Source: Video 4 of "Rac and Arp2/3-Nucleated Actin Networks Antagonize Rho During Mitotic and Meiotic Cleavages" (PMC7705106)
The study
The authors change the activity of the small GTPase Rac and of the Arp2/3 complex, which nucleates branched actin, in early sea urchin embryos and in sea star oocytes, and film actin and cell division.

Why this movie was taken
It follows an embryo with overactive Rac beyond the first cell cycle. A fertilized egg of the sea urchin Lytechinus variegatus, stripped of its fertilization envelope, was co-injected with mRNA for Q61L Rac (constitutively active) and recombinant Lifeact-GFP, and is filmed at the time of the third division. There is one panel and one channel: white is Lifeact-GFP, which labels actin filaments. In normal embryos the paper reports this label in surface microvilli and the cortex, in the cytoplasm, and as a rim around the interphase nucleus. Sea urchin embryos were imaged by confocal microscopy. Images are 30 s apart, 38 frames, so about 18.5 min. No clock or scale bar is visible in the first and last frames.

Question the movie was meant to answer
With Rac constitutively active, how is actin arranged at the surface and inside the embryo at this stage, and how does it change over time?

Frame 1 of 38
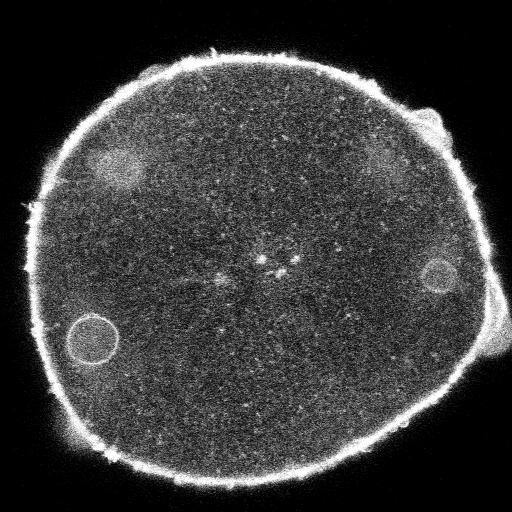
This is a sea urchin embryo whose nuclei have multiplied while its cytoplasm has not been partitioned. By the time of the third division a normal embryo would be four cells. Here one continuous cortex encloses at least two nuclei, with no membrane between them, and two hazier patches are probably further nuclei above or below the confocal plane. Four nuclei would fit two rounds of mitosis without successful cytokinesis, though those rounds precede this movie.

Normally Rho activity at the equator drives formin-built actin filaments and myosin II into a contractile ring, while Rac activity is thought to be kept low there. GTP-locked Q61L Rac should instead keep activating Arp2/3, through the WAVE complex, all around the surface, and a branched network may resist furrowing. The movie tests how that actin behaves as the cell cycle proceeds.

At present the nuclei are in interphase: Lifeact-GFP outlines a smooth, intact rim around each of the two in focus. Actin is concentrated in a dense cortex bearing short microvillus-like spikes and several broad, actin-filled bulges, possibly Rac-driven protrusions. The cytoplasm holds fine puncta and a small central cluster of brighter foci, perhaps actin-coated vesicles or remnants of an earlier failed furrow. No furrow is present.

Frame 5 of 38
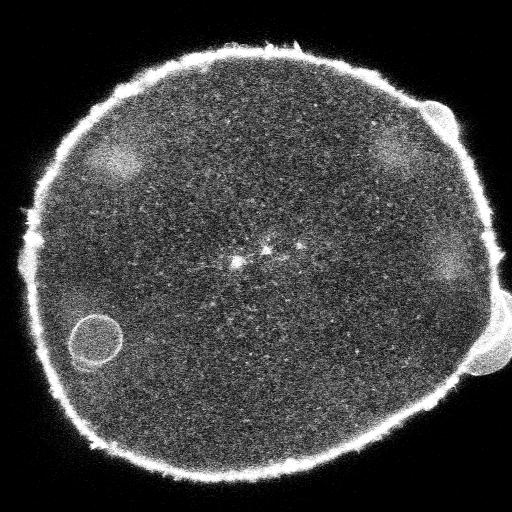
The surface is blebbing, while the interior stays in interphase and no furrow forms. The bulge nearest the out-of-focus nucleus changes shape every 30 s, going from two lobes to one rounded dome, with the dense cortex still running beneath it and a thinner actin rim outside. The larger neighbouring bulge contains nested arcs, as if successive blebs had expanded at the same weak spot. This fits pressure pushing membrane off the cortex, followed by actin reassembly, so my earlier suggestion of Rac-driven protrusions looks less likely, although overactive Rac may still create the weak spots.

One nucleus's rim shrinks and then blurs. It probably drifted out of the focal plane rather than breaking down, because the other nucleus in the same cytoplasm keeps a sharp rim. That nucleus gains a thin second arc on one side, perhaps an envelope lobe or a small adjoining nucleus. The central foci persist in a row, and one brightens, so they are stable actin accumulations of still unknown identity.

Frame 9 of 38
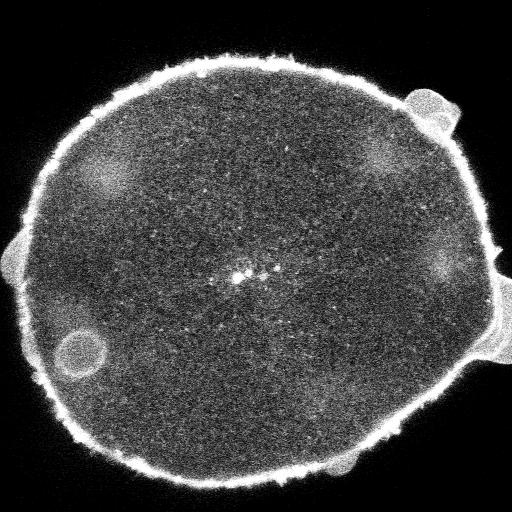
Blebbing is spreading over the surface, suggesting that actomyosin tension is raising internal pressure or that cortex-membrane attachment is weakening. At the established site, a clear, thin-rimmed lobe balloons out beside the old dome, the complex then contracts and brightens, and a fresh lobe swells on its other side, all within about 90 s. This supports the cycle of detachment, actin reassembly and retraction proposed earlier. A low bulge on the side nearest the in-focus nucleus has grown into a dome, and another small bleb has appeared on the lower surface. The dense cortex still runs beneath them without furrowing.

Inside, the central foci draw steadily together, shortening their row by roughly a third. Actomyosin contraction or transport along microtubules could gather them; Lifeact alone cannot say which.

The in-focus nucleus keeps a closed rim, but it becomes thicker and fuzzier in the last minute, and its second arc disappears. A focal shift probably explains this, although early envelope changes before mitosis remain possible.

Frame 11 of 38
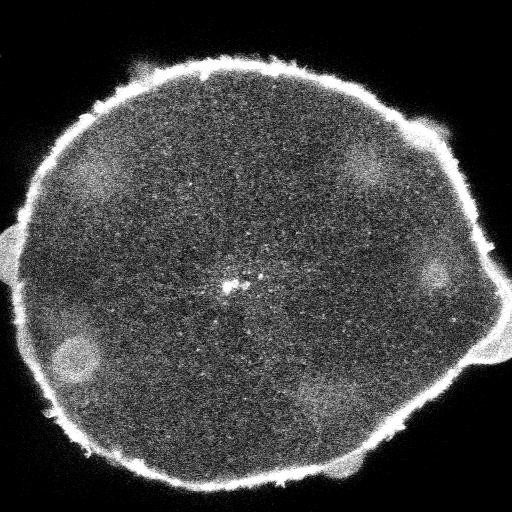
The cortex itself is now deforming as well as shedding blebs. Beneath the largest bleb, the dense actin layer pushes outward into a blunt corner while the flank between it and the next bleb flattens inward. Nuclei and central foci shift toward the opposite side, so the whole embryo is changing shape. Uneven cortical tension, with contraction along the flank and yielding at the corner, would explain this; no paired, inward-cutting furrow appears.

The most active bleb collapses within a minute, from clear lobes to a small, actin-dense wedge on a thickened cortex, a retraction that fits actomyosin pulling the membrane back. Meanwhile, the lower bleb enlarges slightly and a faint new one appears elsewhere.

The central foci continue to coalesce into one tight clump. The sharp nuclear rim is blurring, but its nucleus remains a discrete round body, so focus drift and early envelope breakdown are both still possible. With several hazy patches around the periphery, some could be aster-associated actin rather than nuclei.

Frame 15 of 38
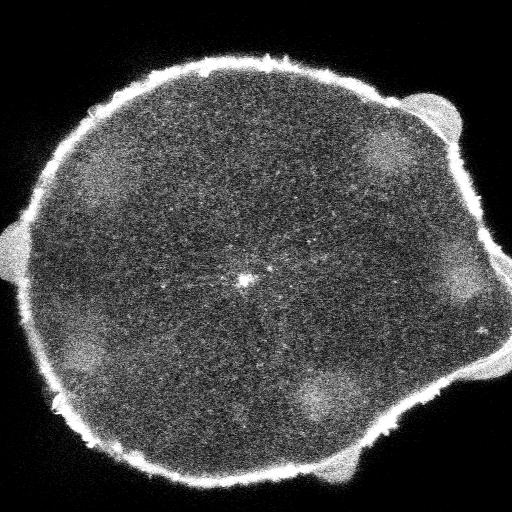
The nuclei are probably entering mitosis together. The nucleus that had a closed Lifeact rim loses it over these two minutes, and the compact body nearest the blunt corner brightens, then spreads into a haze by the last frame. Focus drift could blur one nucleus, but similar changes on opposite sides of a shared cytoplasm make envelope breakdown more likely. The patches may be spindle or aster regions that exclude yolk and so hold more soluble probe.

The retracted bleb reinflates steadily into a broad dome, while the cortex beneath it thins to a fine line. The old cortex is probably disassembling or stretching as cytoplasm fills the bleb.

The corner protrudes further and both flanks now curve inward, perhaps from uneven contraction; an early furrow is possible, but nothing cuts deeply.

The central foci condense into essentially one spot, with faint tracks of puncta radiating from it. That suggests inward transport along microtubules or actin cables, though the filaments themselves are unresolved.

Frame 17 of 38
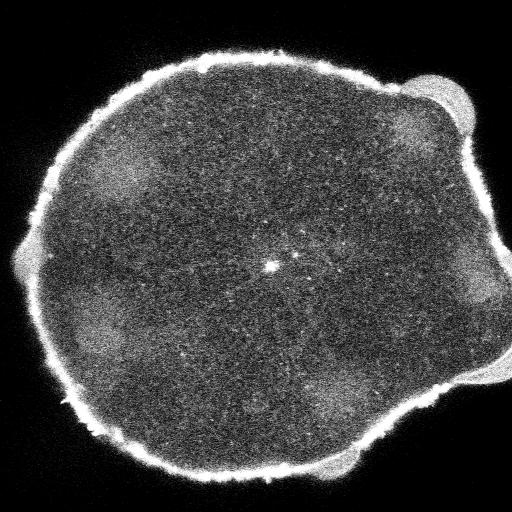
The cortex is yielding where it is thinnest, so pressure inside the shared cytoplasm is probably pushing the cell body outward there. Beneath the reinflated bleb, the fine actin line bows out into a second rounded corner while the bleb widens over it. The flank between the two corners keeps its thick actin and stays drawn in. Over the same minute, the blebs on the opposite side and the lower surface shrink. That fits blebs competing for one pressurized fluid, although each may simply be at its own stage of retraction.

No closed nuclear rim returns, and the patches near the new corner and lower bleb grow more diffuse, which supports mitosis without excluding a focal shift. Five patches share this plane, more than four nuclei would give, so some are probably spindle poles or asters. Asters near the surface could soften the cortex, but the blebs do not all lie over patches.

The central spot moves toward the corners more than twice as far as the cortex behind it, so it is travelling through the cytoplasm rather than just being carried with the cell. Its radiating tracks weaken; gathering may be slowing, or the tracks may be leaving focus. No furrow cuts in.

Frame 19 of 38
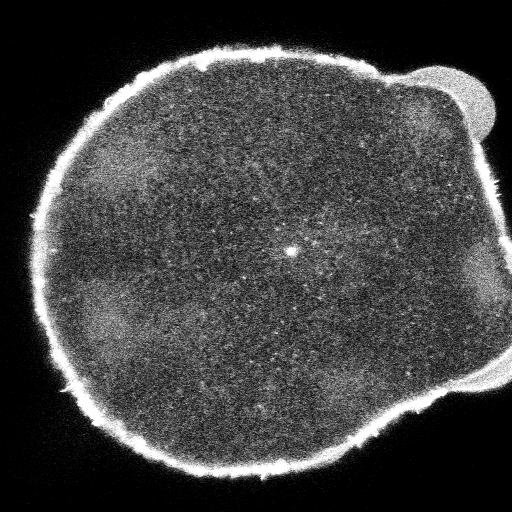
The embryo is now directing its expansion to one side, as the blebs on the opposite and lower surfaces collapse while the bleb over the newer corner keeps swelling. The opposite bleb is almost flat within 30 s, then merges into a thickened cortex; the lower one shrinks to a thin actin wedge. This strengthens the idea of a shared internal pressure, with contraction in one region helping to drive expansion in another. The growing bleb's contents are even and brighter than the main cytoplasm, perhaps because the persisting actin layer beneath it lets cytosol and probe through but holds back yolk granules.

The flank between the corners straightens instead of cutting inward, which weakens the early-furrow reading there. The spiky actin along it persists.

The central spot again moves toward the corners farther than the surrounding cortex. The spot and its companion keep their spacing but dim together, so they have not merged; both may be losing actin or drifting out of focus. Several patches spread and fade while no nuclear rim reforms, consistent with continuing mitosis, though focus could contribute.

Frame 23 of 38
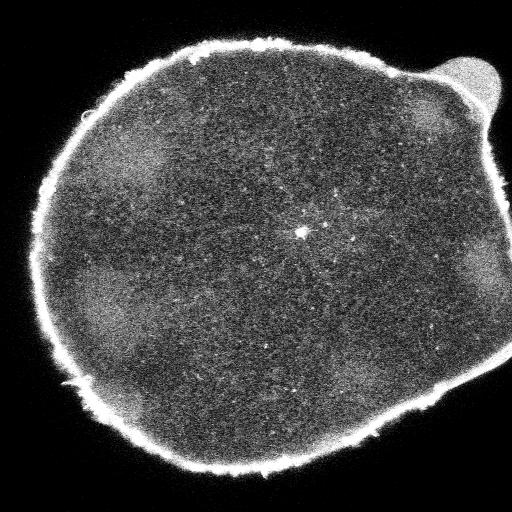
The bleb is rebuilding its cortex in stages rather than simply inflating. Its outer rim gains actin while the old layer beneath becomes thin and ragged. Thirty seconds later, a thick actin band crosses its base, trapping a wedge of granule-free cytoplasm, and the remaining bleb is narrower. Probably new cortex formed across part of the bleb and pulled it in, while membrane beyond it stayed detached. The bleb at the older corner retracts to a single dense layer, and the lower flank loses its inward curve, further evidence against a furrow.

The central spot brightens again and acquires short spikes, with faint lines radiating around it, and its dim companion brightens at the same time. Because they recover together, part of this may be a return toward focus. The spikes and lines suggest that the spot may anchor or nucleate filaments.

The patch under the bleb becomes more compact, those on the opposite side broaden, and a sixth appears beside the lower cortex. Separating spindle poles could add patches, but one may have entered focus; no nuclear rim has reformed.

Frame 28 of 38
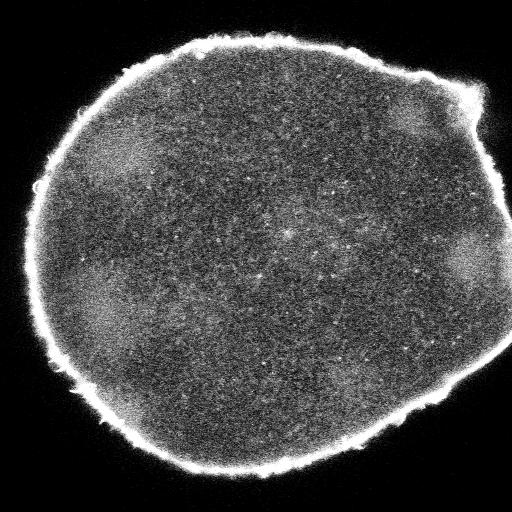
The corner bleb is now cycling back and forth around one weak site. As its rim thickens with actin and pulls in, a fresh lobe swells beside it; that lobe then contracts into a dense shoulder while another balloons from the opposite side. Each switch takes about 30–60 s, so retraction of one lobe probably drives fluid into neighbouring membrane that is still poorly attached. In the final lobe, the inner actin line disappears just as the outer rim thickens, leaving a granule-poor wedge that collapses into an actin-dense cap. This fits the old cortex dissolving while a new one assembles on the bleb membrane and pulls it in. Other blebbing cells are thought to retract in this way over 1–2 min, with myosin contracting the new cortex [PMC4632591], but myosin is not labelled here.

The central spot stays bright for most of the interval, then fades within a minute, leaving scattered puncta. It may be disassembling or leaving focus. The patches persist without nuclear rims, consistent with continuing mitosis. The absence of a furrow says little yet: only 6–7 min have passed since the nuclear bodies dissolved, whereas an embryo with wild-type Rac, filmed in its first division, began to furrow about 12 min after losing its nuclear rim.

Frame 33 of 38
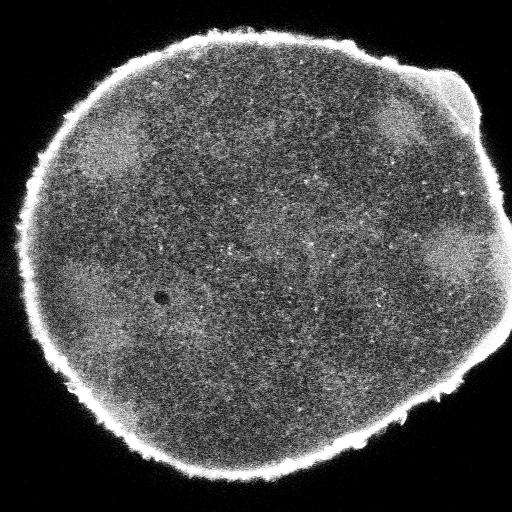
The weak corner goes through another bleb cycle, and its clear lobe steps along the cortex. The dense cap thins within 30 s and a clear lobe swells on one side of it, beside a lower, actin-rimmed one. Over the next minute the first area flattens into a granule-poor wedge while a larger, thin-rimmed dome balloons on the other side. By the last frame the dome is broader and lower with more actin on its rim, so retraction has probably begun. The old actin layer rounds off the corner beneath, perhaps sieving yolk while fluid passes sideways. Because this layer persists during swelling, it does not always dissolve before the new rim assembles.

The whole cytoplasm is also gaining Lifeact signal, by about a tenth, and its texture begins to coarsen. An embryo with wild-type Rac shows a similar but larger rise in mid-mitosis, shortly before furrowing, so this is probably cell-cycle-timed assembly of cytoplasmic actin; a change in depth could contribute.

One central focus lasts about a minute more and then vanishes, leaving scattered puncta in a diffuse haze. The patches near the dome and beside the adjoining flank become rounder and broader, perhaps growing asters. No nuclear rim or furrow forms. A probe-free round body, probably a vacuole or lipid droplet, enters the plane.

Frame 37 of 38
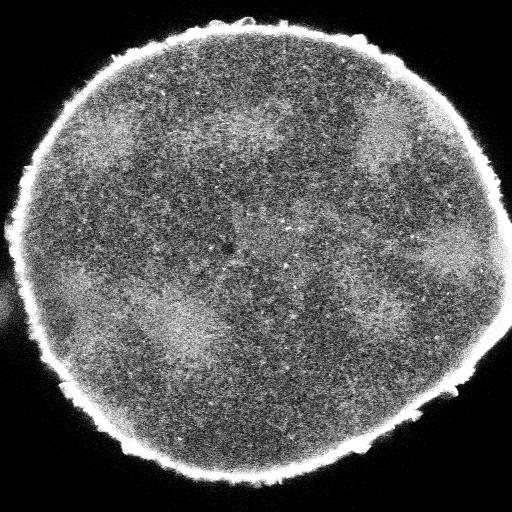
Actin is rising through the whole cytoplasm as the embryo rounds up and its visible blebbing subsides. Lifeact signal between the patches climbs by nearly a fifth in these two minutes, fastest at the end, and the cytoplasm becomes visibly coarser. A first-division embryo with wild-type Rac brightens by about a third in mid-mitosis and then furrows, so the rise here probably means that the cytoplasmic actin cycle still runs with active Rac. A shift of focal depth may add to it.

The dome sinks over about 60 s into a low swelling, its inner actin line disappears, and one thick cortex closes over a granule-poor wedge. Earlier retractions at this site inflated a neighbouring lobe, but none forms here, and the drawn-in flanks on either side bow outward. Cortical tension has probably become more even, with the membrane reattached to new actin. Blebbing may continue elsewhere, because a blurred body appears just outside the opposite cortex.

The patches enlarge and some elongate, giving about seven or eight around the periphery. That could reflect growing asters or separated poles from several mitoses, although droplets entering and leaving the plane show that some may only have come into focus. No nuclear rim returns. No furrow forms either, but it is only 10–11 min since the nuclear bodies dissolved, slightly less than the wild-type embryo needed.

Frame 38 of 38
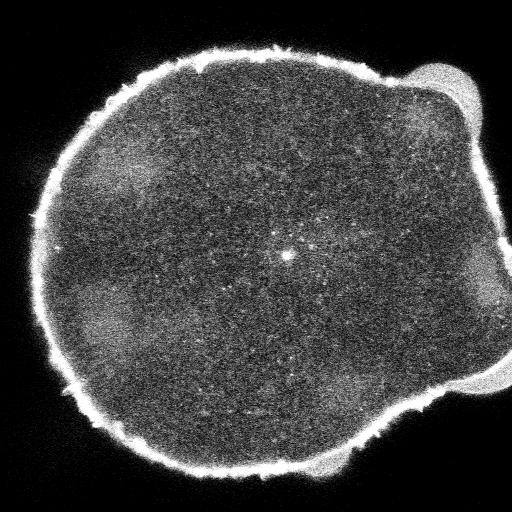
This last step probably does not show 30 s of embryo behaviour, so I would not read it as sudden blebbing. The nearly round embryo appears with two blunt corners, a drawn-in flank between them, granule-poor blebs at both corners and a small one on the lower surface. At the same time, the single bright central focus with its companions is back, the probe-free droplet is gone, and about five patches remain instead of seven or eight. Earlier, these corners and blebs took minutes to develop. The combination closely matches the embryo around frames 17–19, so an out-of-sequence frame is likely; an abrupt focal shift combined with rapid blebbing is possible but less so.

The rounding and bleb retraction at frame 37 therefore remain the last reliable state. Across the movie, the embryo keeps a dense, spiky actin cortex that repeatedly blebs and rebuilds, while its interior never visibly furrows and its nuclear rims, once lost, never return.

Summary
This embryo keeps at least two nuclei in one undivided cytoplasm, under a dense, spiky actin cortex. Locked-active Rac probably sustains branched actin all around the surface, while residual actomyosin tension may pressurize the interior. Membrane lifts off weak cortical sites as blebs, then regains actin and retracts.

At 0 min, Lifeact-GFP outlined two interphase nuclei, and small bulges were already present. Blebbing spread over the first 4 min. From 5 to 9 min the cell body pushed out two blunt corners; the blebs elsewhere shrank while one at the newer corner grew. Meanwhile the central actin foci gathered into one main spot with a small companion. The in-focus nuclear rim blurred from 3.5 min and was gone by 6 min, and both nuclear bodies dissolved into haze at about 6.5–7.5 min, probably at mitotic entry, although focus drift could contribute. From 11 to 17 min the newer corner cycled through blebs, and the central foci faded around 13–15.5 min. From 13 to 18 min cytoplasmic Lifeact rose by about a third and coarsened, and by 18 min the embryo was rounding up. No furrow cut in. The last frame resembles 8.5–9 min and is probably out of sequence.

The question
The movie answers partly. At the surface, actin forms a thick, continuous cortex with short spikes throughout, plus blebs whose rims thicken with actin as they retract (frames 11, 19, 23, 28 and 33). Inside, actin marks interphase nuclear rims (frame 1), fine puncta and central foci that converge and later vanish (frames 1–32), and then a general cytoplasmic rise (frames 28–37). Hazy patches persist after rim loss (frames 15–37); they are probably yolk-poor spindle or aster regions holding soluble probe. Earlier cleavage failed, since the nuclei share one cytoplasm, but this cycle is undecided. The reliable frames end about 11 min after the nuclei dissolved, and a companion first-division embryo with wild-type Rac furrowed only about 12 min after rim loss. The companion embryo with Q61L Rac did not furrow even 24 min after rim loss. One plane, with no control at this stage and no microtubule or DNA marker, cannot prove that Rac caused these features or that mitosis finished.

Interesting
First, blebs recur at one corner despite active Rac, although in T cells it is loss of Arp2/3 activity that triggers blebbing [PMC7028084]. The companion Q61L embryo stayed smooth through its first division, so active Rac alone did not cause blebbing there. Excess branched actin may leave the cortex unevenly attached or tensed, and later stage, repeated cleavage failure, envelope stripping or injection could contribute. Blebbing is clear, its cause uncertain. Compare stripped controls of the same age, inhibit Arp2/3 or myosin II, and image membrane, active ezrin-family linkers and myosin.

Second, central foci converge over about 9 min, then disappear. The companion Q61L embryo also gathers bright puncta and a cluster without ever furrowing, which favours actin-coated vesicles or other Rac-induced actin over furrow remnants. Dynein or actomyosin may move them. Convergence is fairly certain, while disappearance could be focal. Take z-stacks with membrane and microtubule markers, and depolymerize microtubules or inhibit myosin.

Third, cytoplasmic actin rises 6 min or so after probable mitotic entry, as it does before furrowing with wild-type Rac, and the embryo rounds up in the same minutes. The actin cycle may therefore keep running with active Rac, and the same signals may even out cortical tension. This is tentative, from one embryo and cycle, and depth could add to the rise. Film several cycles with histone and active-Rho reporters, and test whether cell-cycle arrest stops the rise and the shape changes.

